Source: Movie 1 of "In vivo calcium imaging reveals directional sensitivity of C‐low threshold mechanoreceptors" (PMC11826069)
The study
The authors image calcium in C-low threshold mechanoreceptors (C-LTMRs), a class of C-fibre touch neurons of hairy skin, in living anaesthetised mice, to test how they respond to mechanical stimuli on the leg.

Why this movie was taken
It records responses to a motorised rotating soft brush on the leg of the same side. Adult TH-CreERT2 GCaMP6 mice were given tamoxifen, so tyrosine hydroxylase-positive neurons express GCaMP (brighter when calcium rises). The view is the exposed L4 dorsal root ganglion, 10x objective, open pinhole, recorded at about 4 Hz. Left panels: brushing with the hair (torso to paw); right: against the hair. Top: raw signal, green. Bottom: average signal over the whole video in grey, with ΔF/F overlaid in green. The printed speed label starts at 1.55 cm/s and ends at 30 cm/s; the caption lists 1.55, 3, 6, 10, 20 and 30 cm/s. The brush turned four times per speed. The clock runs from 0 to about 3 min 37 s. Scale bar 100 µm.

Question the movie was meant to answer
Do these neurons respond to brushing, and does the response depend on brush speed or direction?

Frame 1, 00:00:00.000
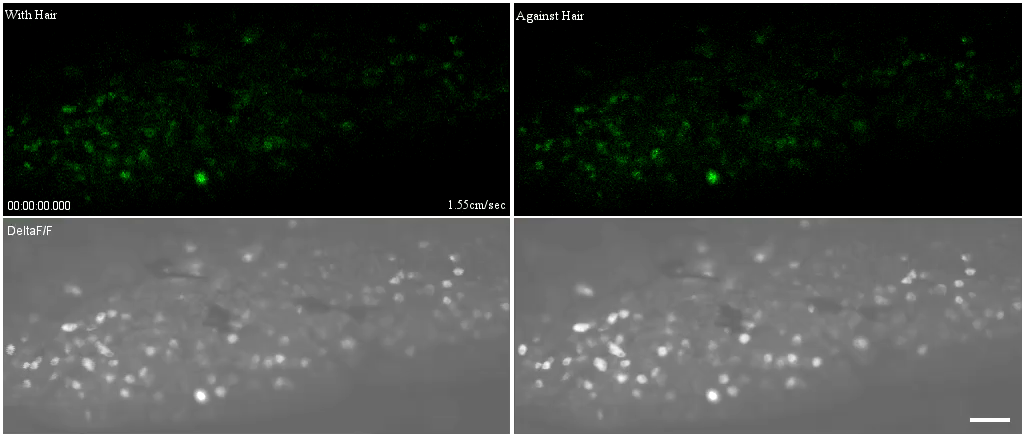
These small round cells are the cell bodies of C-LTMRs in the L4 dorsal root ganglion, kept fluorescent by GCaMP6 because tamoxifen opened the reporter in tyrosine hydroxylase-positive neurons. Each sends one branch through the nerve to lanceolate endings around hair follicles and another to the dorsal horn. From other work, hair deflection or skin stretch opens mechanosensitive channels in those endings, probably including Piezo2, and slow unmyelinated spikes travel inward; as they invade the soma, voltage-gated calcium channels open and GCaMP brightens. The signal therefore reports spiking indirectly, smoothed over a second or so. Brushing at rising speed, with or against the hair, tests whether these neurons encode speed or direction.

At the start the population is quiet: no ΔF/F overlay marks any cell, and most somata are dim in the raw signal under both conditions. The same arrangement of cells appears in both recordings, so individual neurons can be compared between directions. One soma near the ganglion edge is already bright in both, more likely from strong expression or high resting calcium than from touch. The average image reveals many more neurons, but it pools the whole recording, so its brightness mixes expression with activity still to come.

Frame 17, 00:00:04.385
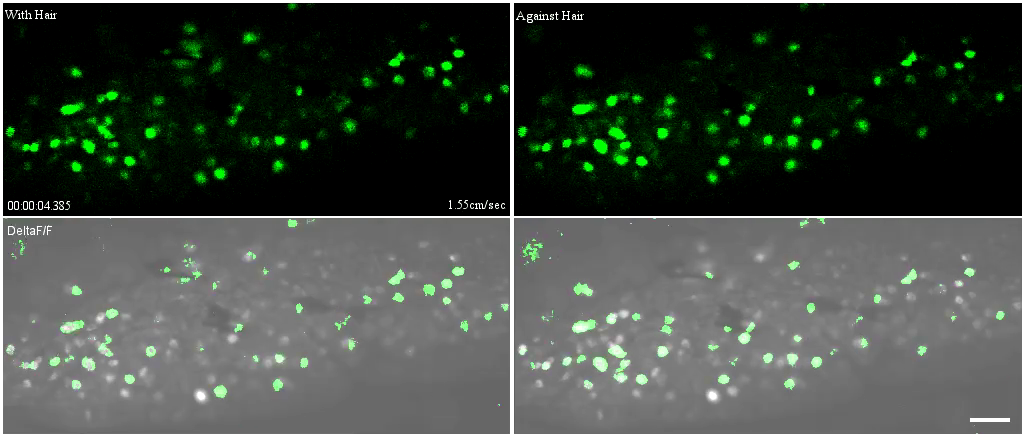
The C-LTMRs have started firing to the slowest brush, 1.55 cm/s, in both directions. The ganglion stayed quiet until about 2 s; by 3.3 s dozens of somata had brightened sharply, and more have joined by 4.4 s. Such abrupt rises probably reflect spike bursts invading the soma as bristles deflect hairs.

Recruitment order depends on direction. With the hair, the cluster at the far end of the ganglion from the dense group is already bright at 2.7 s, ahead of most of the dense group. Against the hair, the dense group leads from 2.7 s and that far cluster starts to rise only at 3.8 s. The brush covers about 1.7 cm in that second, far longer than C-fibre conduction delays, so the order probably reflects receptive fields being reached in opposite sequence. Most responders are shared; a few neurons show ΔF/F in one direction only, but one pass cannot separate preference from timing.

The soma bright at rest shows no ΔF/F, supporting the earlier reading.

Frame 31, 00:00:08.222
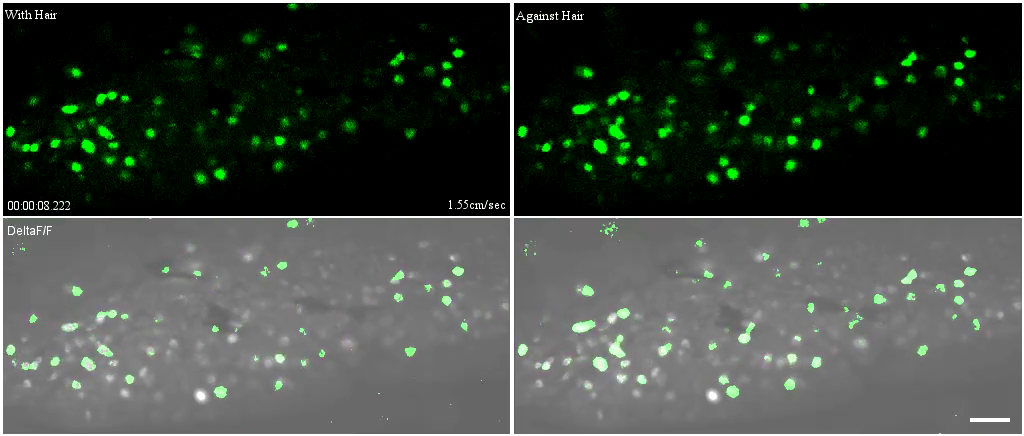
The C-LTMR response has passed from recruitment into a staggered, prolonged phase, still at 1.55 cm/s. With the hair, ΔF/F is broadest around 5 to 5.5 s; several neurons then fade, including a group at one margin, while many in the dense group stay bright. Against the hair, recruitment continues to about 6.6 s and more somata remain active at 8.2 s. Many of the brightest somata reach the top of the display range, so their flat plateaus cannot be graded.

One neuron strengthens the receptive-field explanation: the one beside the constantly bright soma is strongly active from 2.7 s with the hair, but against it only after 4.4 s, and it ends up equally bright both ways, so its earlier mismatch was timing. An isolated neuron below the far cluster behaves differently. It starts near 3.8 s in both directions, but its rise is about twice as large against the hair, even after it strengthens with the hair at 8.2 s. That fits a graded preference for opposed hairs better than later contact.

The lasting brightness could reflect continued contact, afterdischarge (known in C-LTMRs) or slow calcium clearance and GCaMP decay. The fuller response against the hair might mean stronger hair deflection, but could equally be a later phase of the sweep.

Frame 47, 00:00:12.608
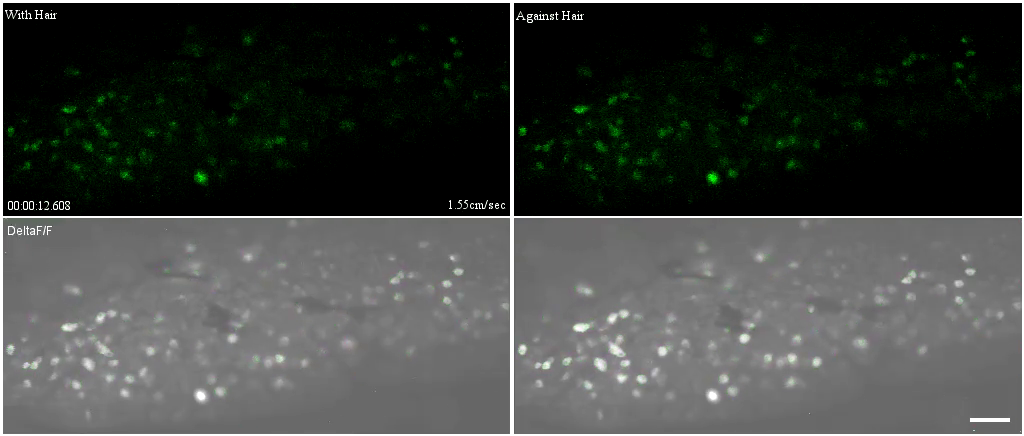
The C-LTMR population is returning to rest while the brush is still set to 1.55 cm/s, so the activity is tied to a passage of the brush rather than sustained throughout. With the hair, most neurons drop out of ΔF/F between 8.8 and 9.9 s. Against the hair, many remain active until about 10.4 s and only a few past 11 s. By 12 s both overlays are essentially empty. The constantly bright soma stays bright, which argues against focus loss.

The gradual fade over 2 to 3 s suggests spiking has slowed or stopped as the bristles leave the receptive fields. Pumps probably then clear calcium as GCaMP releases it, though fading afterdischarge could contribute. One neuron is an exception: a second soma next to the constantly bright one rises again with the hair at 8.8 to 9.3 s, so the brush is probably still reaching a few fields as most fall silent.

The neuron beside the constantly bright soma outlasts most others in both directions, despite being recruited early with the hair. Decay therefore does not simply follow recruitment order; response size, repeated contact or cell-specific clearance may matter too.

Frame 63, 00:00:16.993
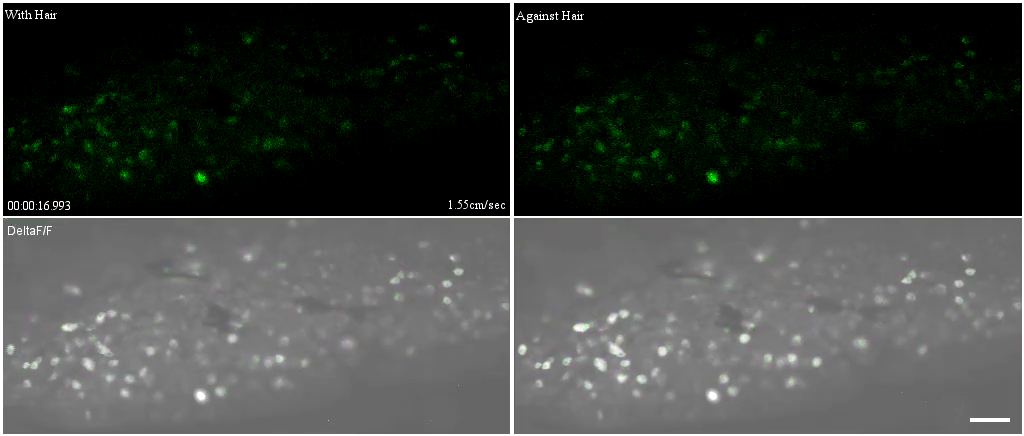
The C-LTMRs stay at rest between brush contacts, and the last of their calcium signal drains away. No ΔF/F reappears in either direction over these 4.4 s. In the raw signal, though, many somata that were still faintly bright at 12.6 s, especially after brushing against the hair, dim a little further by 17 s. The population was therefore not fully back to baseline when the overlay emptied, which refines the previous note. The constantly bright soma holds its level, so bleaching or focus drift is an unlikely cause.

This slow tail probably reflects pumps and mitochondria clearing residual calcium, although sparse afterdischarge too weak to register cannot be excluded. With the speed label still at 1.55 cm/s, the silence suggests that the bristles are off the receptive fields between turns. In other work, C-LTMRs fatigue with repeated stimulation, so the next pass will show whether this pause is long enough for the same neurons to recover.

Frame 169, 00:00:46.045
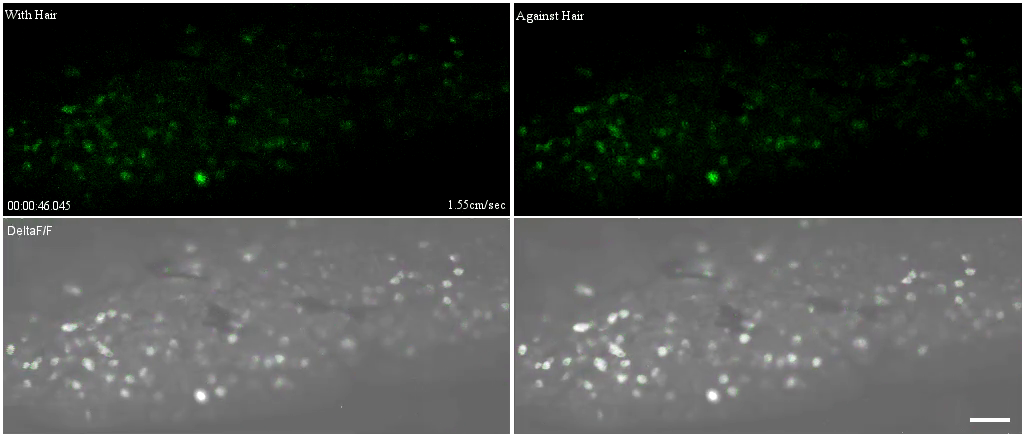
The C-LTMRs have answered two more turns of the brush, still at 1.55 cm/s. A second wave began near 19 s, peaked at about 22 s with the hair and 24 s against it, and faded by about 29 s. After quiet at 33 to 35 s a third wave began near 36 s, peaked at 39 to 41 s and was nearly gone by 46 s. The roughly 17 s spacing fits one response per brush turn, and the same neurons fire again.

Recovery looks incomplete, and unequally so. With the hair, the population peak is 25 to 30% below the first wave in both repeats; against it, only about 13 to 17% below. Resting brightness returns to the same level each time, so bleaching is unlikely; fatigue or slightly changed brush contact could explain the decline.

The recruitment order repeats: the far cluster rises about 1 s earlier with the hair than against it. The neuron beside the constantly bright soma again responds early with the hair and about 3 to 4 s later against it, strengthening the receptive-field explanation.

ΔF/F is also broader and longer-lasting against the hair, with the isolated neuron still active at 43.9 s. This weakens the earlier idea that sweep phase explains the difference; stronger hair deflection is plausible, but recording order or brush contact could contribute.

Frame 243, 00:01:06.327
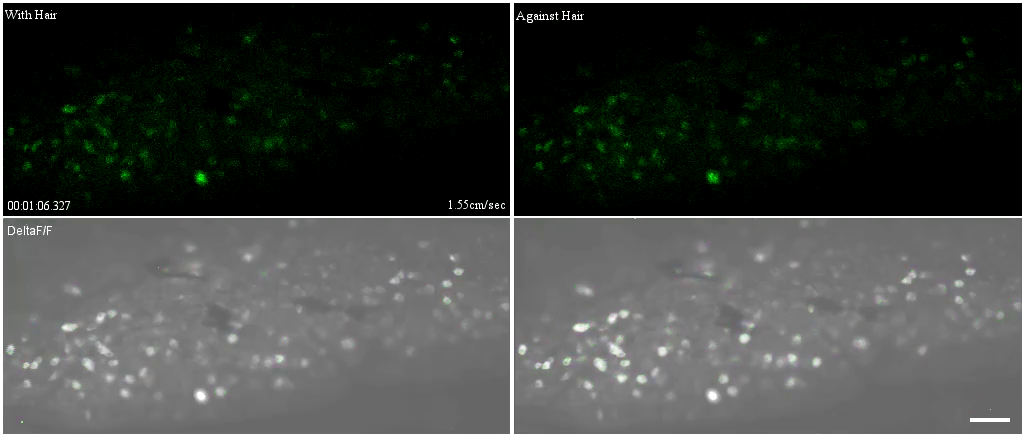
The C-LTMRs answer a fourth brush turn, then return to rest, still at 1.55 cm/s. Quiet at 52.6 s, they begin to rise at 53.2 s; only a few retain ΔF/F at 59.2 s and none clearly by 63 s. With roughly 17 s spacing, this completes the four turns at the slowest speed. Many neurons still respond strongly, but with the hair the population peak is now about 40% below the first wave, against about 15% when brushed the other way. That, with a shorter response in both directions, fits partial fatigue, though lighter contact or less afterdischarge is possible.

Brushing against the hair therefore gives more extensive ΔF/F at 55.9 s. Larger hair deflection could open more mechanosensitive channels. The isolated neuron below the far cluster is active both ways but more than twice as strongly against the hair, which is graded preference rather than all-or-none selectivity.

Timing also separates neurons. Against the hair, the far cluster peaks at 57.6 s, well after the dense group started at 53.2 s, whereas with the hair the two rise together or the cluster leads. Two adjacent neurons beside the constantly bright soma mirror each other: one fires early with the hair and only briefly, late, against it; the other is strong against the hair and weak with it.

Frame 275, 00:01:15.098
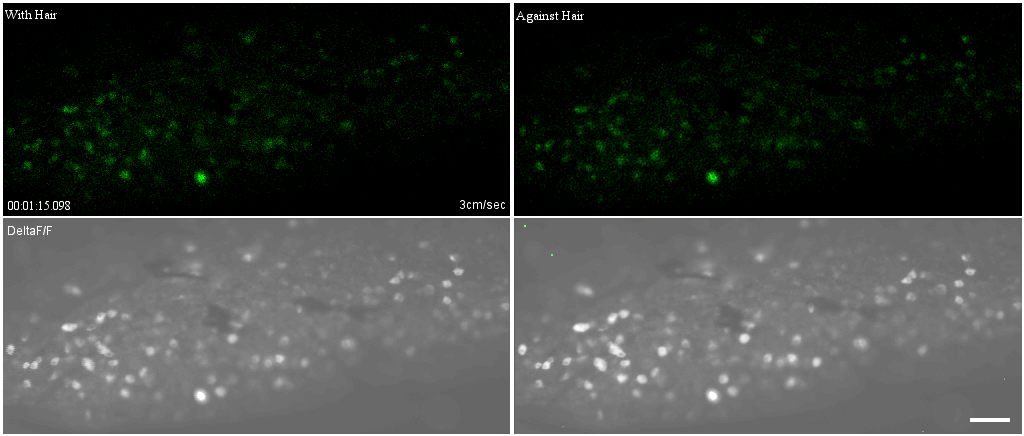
The C-LTMRs are at rest as the test moves to 3 cm/s: no soma shows ΔF/F in either direction, and most are as dim in the raw signal as they were at 66 s, while the constantly bright soma stays bright. Residual calcium from the slowest brushing had therefore already been cleared before the block ended, leaving neurons near baseline with no obvious persistent firing. The signal is blank between the two speed blocks, so the clock may not give the true rest period, and small brightness differences between blocks should not be read as fatigue or recovery.

The new label supports the earlier count of four turns at 1.55 cm/s. If the brush path is unchanged, turns should now come about every 9 s, and receptive fields should be crossed in half the time. Faster recruitment in the same order would support the sweep explanation. The size of the responses will bear on speed tuning, though briefer contact and a shorter recovery between turns could also reduce them.

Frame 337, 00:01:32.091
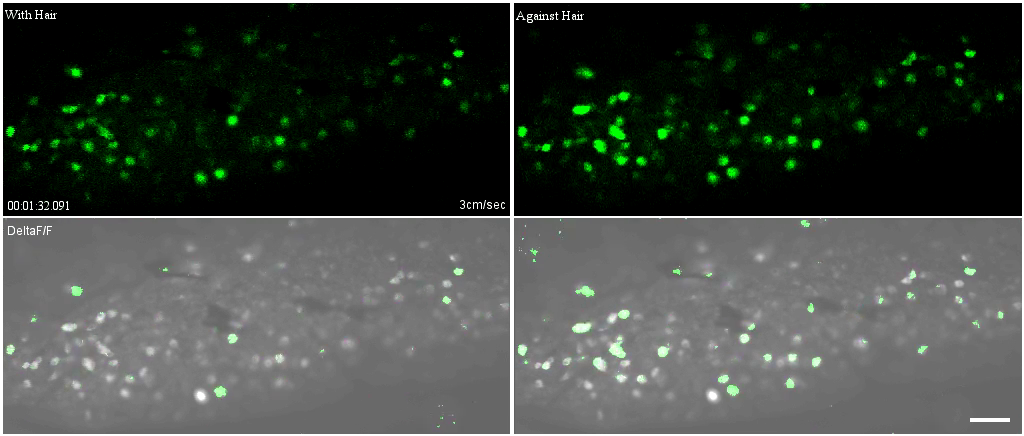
The C-LTMRs respond strongly at 3 cm/s, in shorter, more synchronous waves. Quiet at 81.1 s, dozens of somata are bright in both directions by 83.3 s, yet ΔF/F has largely gone by 86.6 s and raw signal is near baseline by 89.4 s. A second response peaks at 91.5 s with the hair and 92.1 s against it, about 8 to 9 s after the first, matching the predicted turn interval. Halved contact time probably compresses spike bursts, so the far cluster and dense group now overlap; at 83.3 s the far cluster is still stronger with the hair, as the sweep explanation predicts.

The first response with the hair is larger than the last one at 1.55 cm/s, so neurons probably recovered between blocks. The second turn then weakens again, by almost 30% with the hair but under 10% against it, and at an unchanged turn interval, so fatigue is more likely than a shift in sweep phase. It is not uniform: the solitary soma outside the dense group is stronger with the hair on the second turn. The isolated neuron below the far cluster responds both times in both directions, but two to three times more strongly against the hair.

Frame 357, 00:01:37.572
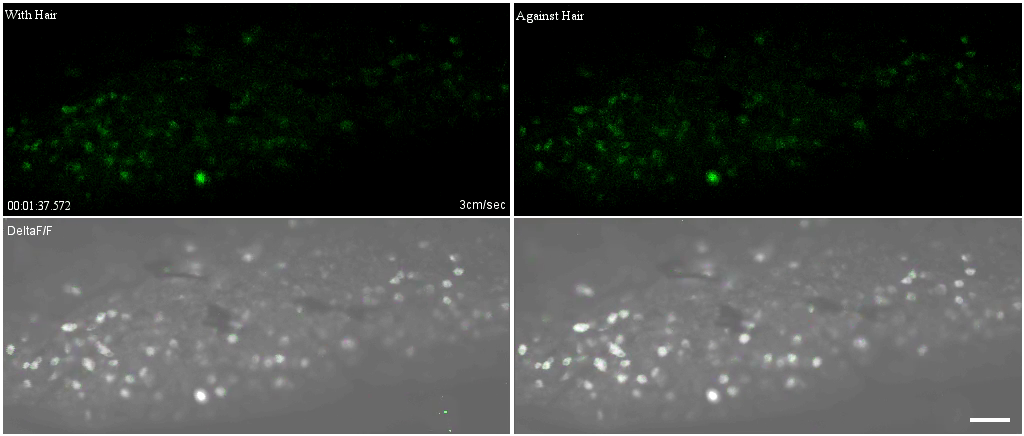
The C-LTMRs fall silent after the second turn at 3 cm/s. With the hair, only a couple of somata keep ΔF/F at 93.2 s. Against it, a reduced set persists, including the isolated neuron below the far cluster, and both overlays are essentially empty by 94.3 s. Raw signal then drains only slightly through 97.6 s while the constantly bright soma remains bright, so most of the calcium signal is lost within about 2 to 3 s, leaving a slow, weak tail.

This speed helps with an earlier question: because GCaMP can fall this fast here, slow clearance alone is unlikely to explain the several-second plateaus at 1.55 cm/s. Continued spiking during longer contact, perhaps with afterdischarge, fits better.

With the hair, the dense group and far cluster only fade from 92.1 s, so no late wave makes up for their weaker second response. The isolated neuron is fading there too, after a modest rise, while against the hair it is still climbing to its peak at 92.6 s. Its difference between directions is one of size and lag, not of silence.

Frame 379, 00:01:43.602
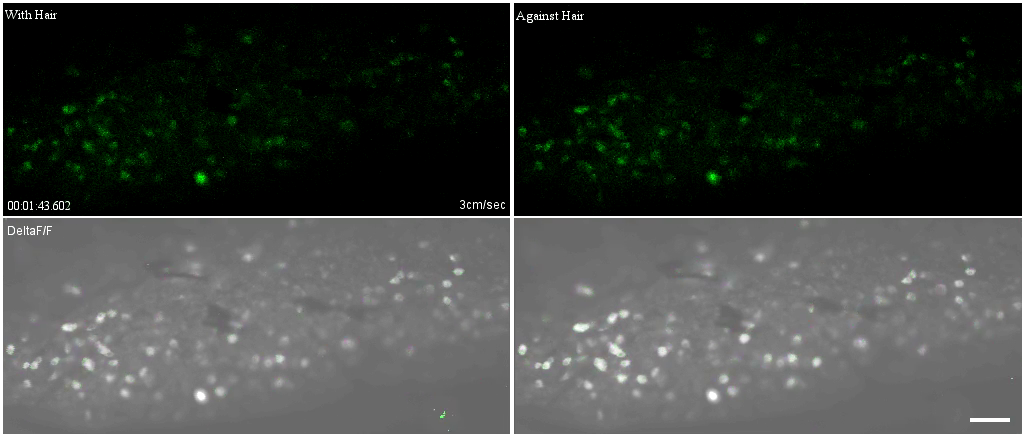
The C-LTMRs answer a third turn at 3 cm/s and recover before the next. They are quiet at 98.7 s, bright by 99.8 s and near baseline by 103.6 s; spacing from the second response is again roughly 8 to 9 s, so this shorter rest still lets many neurons fire.

The sweep order holds: at 99.8 s the far cluster is active with the hair but dim against it, joining there by 100.9 s. The solitary soma outside the dense group leans the other way, responding strongly by 99.8 s against the hair and gaining ΔF/F with it only at 100.9 s. Receptive-field position explains these paired reversals better than directional preference.

The population peaks at 100.3 s with the hair and 100.9 s against it, and the peak with the hair is about 30% lower. With the hair it has slipped again from the second turn, which fits mounting fatigue, while larger hair deflection remains a plausible reason for the stronger response against it. The isolated neuron is an exception, equally bright in both directions this time. One central soma stays bright with the hair through 102.5 s; it rose only at 100.9 s, a second after its neighbours, so later contact is the simplest reason.

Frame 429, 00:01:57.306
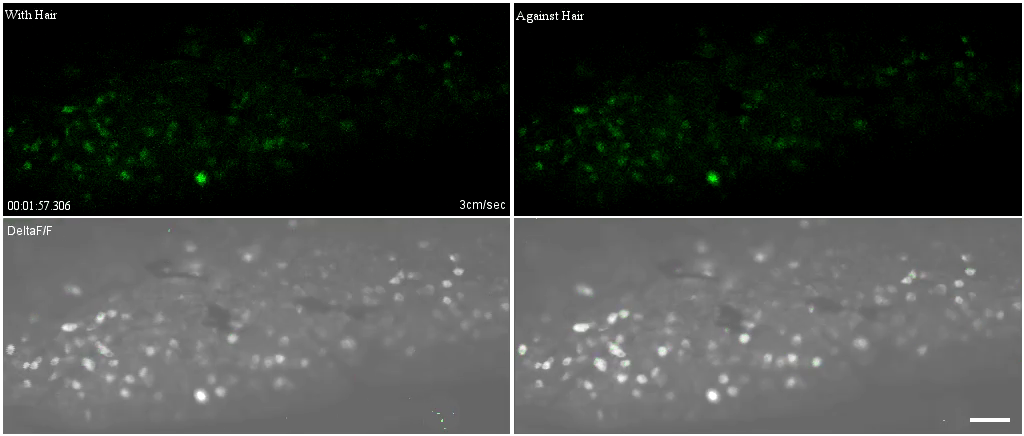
The C-LTMRs answer the fourth turn at 3 cm/s, then settle. Quiet at 105.8 s, dozens of somata are bright in both directions by 108.5 s, again roughly 9 s after the previous response. The population rises and falls over the same 1.6 s or so in each direction, but the peak is over 40% lower with the hair. More somata therefore still look bright against the hair at 110.7 s because they started from higher levels, approaching baseline by 112.9 s; deeper hair deflection could explain the larger response.

Over the four turns the typical neuron has lost about half its response with the hair but only about 15% against it, although saturation of the brightest somata may hide some loss. Resting brightness has not fallen, so fatigue is more likely than bleaching.

The central soma that outlasted its neighbours with the hair is dim at 108.5 s and bright at 109.6 s, whereas against the hair it is already bright at 108.5 s. This favours later receptive-field contact over slow clearance.

One caution about earlier notes: many visibly bright somata carry little ΔF/F overlay here, so an empty overlay does not establish silence.

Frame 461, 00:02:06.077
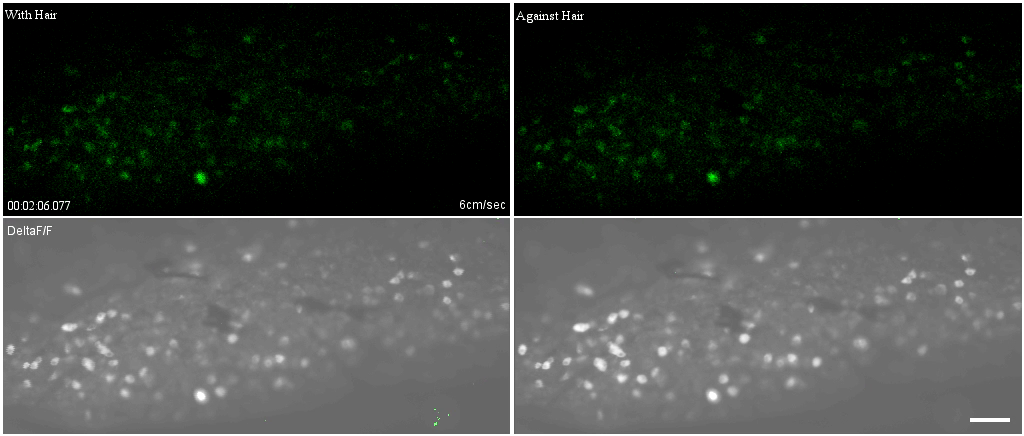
The C-LTMRs are at rest as the test moves to 6 cm/s, with no soma showing a response in either direction. Raw brightness of the dense group and of the population is essentially the same as at 117 s, before the break, so the calcium evoked at 3 cm/s had already been cleared by then; the faint tint left on some somata in the overlay at 117.3 s had no matching raw signal and should not be read as calcium. The dim somata remain visible and the constantly bright soma stays bright, so the neurons are still in view and probably near resting calcium. The recording is blanked between blocks, so the clock may understate their rest, and slight differences in grainy raw signal should not be read as fatigue.

The label change supports the count of four turns at 3 cm/s. If the brush path is unchanged, turns should now come about every 4 to 5 s. Since the earlier signal took 2 to 4 s to decay, successive responses may begin before calcium is fully cleared, so smaller ΔF/F could reflect fatigue or incomplete recovery as well as speed tuning.

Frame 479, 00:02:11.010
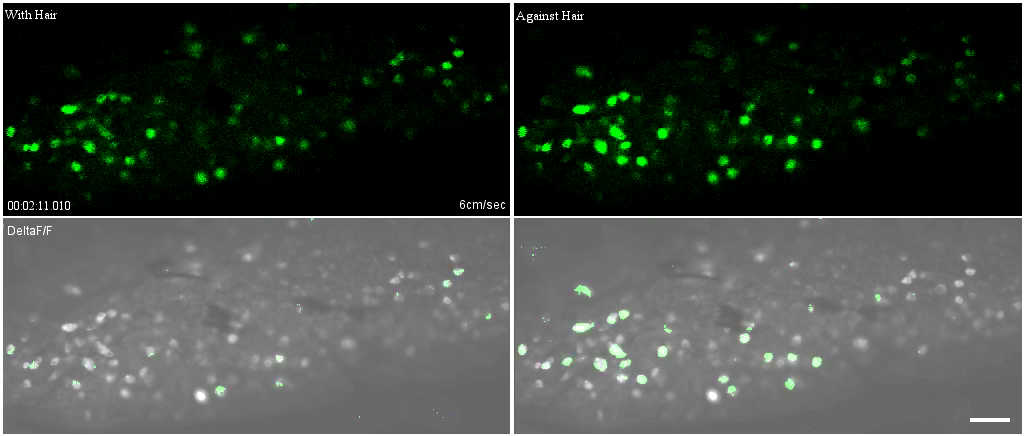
The C-LTMRs have begun responding to 6 cm/s, and the wave is steeper than at the slower speeds. The population stays near rest until about 129.4 s. At 130.5 s modest brightening appears, more clearly with the hair, and by 131.0 s dozens of somata are bright in both directions. The brush covers about 3 cm in that last half-second, so many receptive fields are probably contacted almost together, synchronising spike bursts.

The sweep order survives: the far cluster is active with the hair but still dim against it, while the solitary soma outside the dense group shows the reverse. Of the two neurons beside the constantly bright soma, both are active against the hair but only one with it.

Although the response with the hair started no later, its ΔF/F is sparse, whereas that against the hair is widespread. A later onset therefore cannot explain this difference. Stronger hair deflection fits, but the wave with the hair may still be building.

